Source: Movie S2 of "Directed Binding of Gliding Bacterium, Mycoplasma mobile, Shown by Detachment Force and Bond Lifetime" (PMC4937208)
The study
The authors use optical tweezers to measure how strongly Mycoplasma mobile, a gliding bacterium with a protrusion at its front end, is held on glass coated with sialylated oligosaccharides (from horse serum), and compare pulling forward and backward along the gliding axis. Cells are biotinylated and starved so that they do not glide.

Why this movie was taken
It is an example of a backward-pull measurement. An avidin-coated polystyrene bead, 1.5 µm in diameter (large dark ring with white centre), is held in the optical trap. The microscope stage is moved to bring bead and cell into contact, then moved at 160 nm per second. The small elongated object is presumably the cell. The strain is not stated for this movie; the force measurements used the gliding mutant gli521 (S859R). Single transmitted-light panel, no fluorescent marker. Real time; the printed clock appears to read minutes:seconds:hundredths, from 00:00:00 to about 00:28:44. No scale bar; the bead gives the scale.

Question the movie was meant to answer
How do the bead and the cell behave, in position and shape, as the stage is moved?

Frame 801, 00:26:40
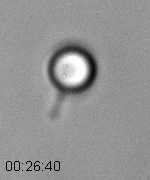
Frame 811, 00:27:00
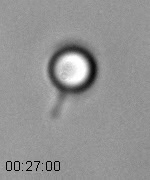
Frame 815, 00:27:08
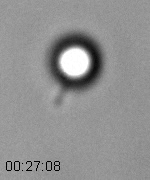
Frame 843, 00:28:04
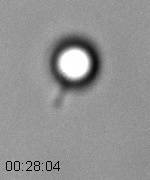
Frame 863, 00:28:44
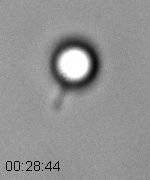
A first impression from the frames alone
After detachment the cell appears to catch the glass again within about a second, without renewed slack. Seen: from frame 815 to 863 bead and tip both move again in the pull direction, the tip by about 0.1 µm and the bead by somewhat less. The bead's ring narrows and a strand-side notch returns, repeating the optical signs of first loading. The tip pace (roughly 60–70 nm/s) is close to its pace before the plateau. In the first loading the bead lagged for many seconds; now it follows almost at once. Inference: a starved cell can rebind sugars passively, and because the cell is already drawn out straight, stage motion reaches the bead sooner. Passive rebinding would bear on how gliding cells avoid being lost after a slip.

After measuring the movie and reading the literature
Freed cell reloads at once, as already plotted
In the one release filmed, a starved Mycoplasma torn off the glass is dragged along by something on the glass again within a fraction of a second, a case of the repeated load-and-release pattern that the paper already plots and counts.

What cannot be tested comes first. The movie holds one release and stops 1.6 s later. The stage is not visible after release, and no sugar-free or free-sugar control exists for this cell. What holds the cell the second time is therefore untested.

The observation itself is sound, for 1 of 1 event. A starved Mycoplasma mobile cell is pulled backward until it lets go at frames 811-815. The bead returns to trap centre within noise, and the visible cell tip recoils about 12-13 px. From frame 815 to 863 the bead moves about 2 px along the pull axis at 1.10 px/s; unloaded windows never exceed 0.37 px/s. The tip advances about 4 px at its earlier pace, 2.58 against 2.59 px/s by template tracking, and the bead's ring narrows. It is not an exact replay: the ring is wider at equal bead displacement, and the pace slows within the 1.6 s.

The best explanation is that the moving glass pulls through new contacts. Recoil would shorten the cell, yet the bead-tip distance grows. In Movie S4, with the stage stopped, the bead is flat on the second plateau and after the final release; its first plateau creeps, but toward trap centre, opposite to reloading. That contacts are new is inferred: the tip moved about 0.4 um, beyond the reach of legs of 50-100 nm, while force fell to about zero. An unseen tether is not excluded.

Parts of the first reader's interpretation are weaker. The tip starts about 0.24 s after release, about 38 nm of stage travel, close to the paper's mean slack of 36 nm; so slack is short rather than absent. Sugar binding is not shown, because a cell on sugar-free BSA glass also reloads about 0.3 s after a full return.

The paper already reports the phenomenon. Fig. 2A marks six detachments in one pull, with a climb soon after the largest. Fig. 2B shows reloading in backward pulls, Fig. 3C and Fig. S1 separate initial from subsequent detachments, and the Discussion refers to a second bond taking time. One difference remains: in the printed backward serum trace, 2 of 2 full returns wait about 1.5 and 3 s, while this cell waits at most 0.3 s. One event cannot show that this is more than ordinary spread. The finding is real, ordinary for this assay, and of low added interest.

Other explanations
1. Some contact never let go (about 15%). For: stepwise release in Fig. 2A and Fig. 5B, immediate bead response, and quick reloads in the printed backward trace that follow partial, not full, release. Against: full return of this bead and about 0.4 um tip recoil. A long slack membrane tether would escape this; none is visible.
2. Nonspecific sticking of cell or bead (about 15%, counted inside the 80% for new contacts). For: BSA glass reloads, 2 of 2 traces; bead and ring move before the tip. Against: serum-coated glass, on which the paper reports no binding with free sialyllactose or with a Gli349 mutant.
3. Settling or trap/cell relaxation (about 4%). For: the reload pace slows with time and the ring follows a different path from first loading. Against: bead moves away from trap centre, bead-tip length grows from 47.5 to 50.2 px where recoil would shorten it, and S4 is flat after release (only 0.47 s).
4. Fluid drag, splice, focus or tracking error (about 1%). Drag is below 0.015 pN at 1,000 nm/s; frame differences are unremarkable except at release.

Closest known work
Nearest, opened: PMC4937208 (source). Same assay, species and pull speed, with repeated load and release, counted subsequent detachments and a stated second bond. Left over: the tail of this movie, with one short reload delay after a full backward release; the paper gives no distribution of delays.
PMC8498583 (opened, passages only): M. pneumoniae with a trapped bead; under free sialyllactose, cells creep and detach. Active cells; passive rebinding not treated in the passages read.
PMC7844421 (search result only, not opened): KIF1A kinesin rapidly reattaches after detaching in a trap.
Four searches showed no paper on passive rebinding of starved M. mobile.

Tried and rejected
Background texture as a stage marker: no stage motion recovered. The S4 tip threshold tracker jumped between cell and ring and was discarded. The first bead-versus-ring comparison mixed list index with frame number; it was corrected in a check and shows that the reload does not retrace the first loading. The S4 final slow-motion slope (-4.7 px/s over 0.05 s) falls in the end of the recorded release and was not used as a control. 'Exact repetition of first loading' and 'no slack' were dropped from the claim.

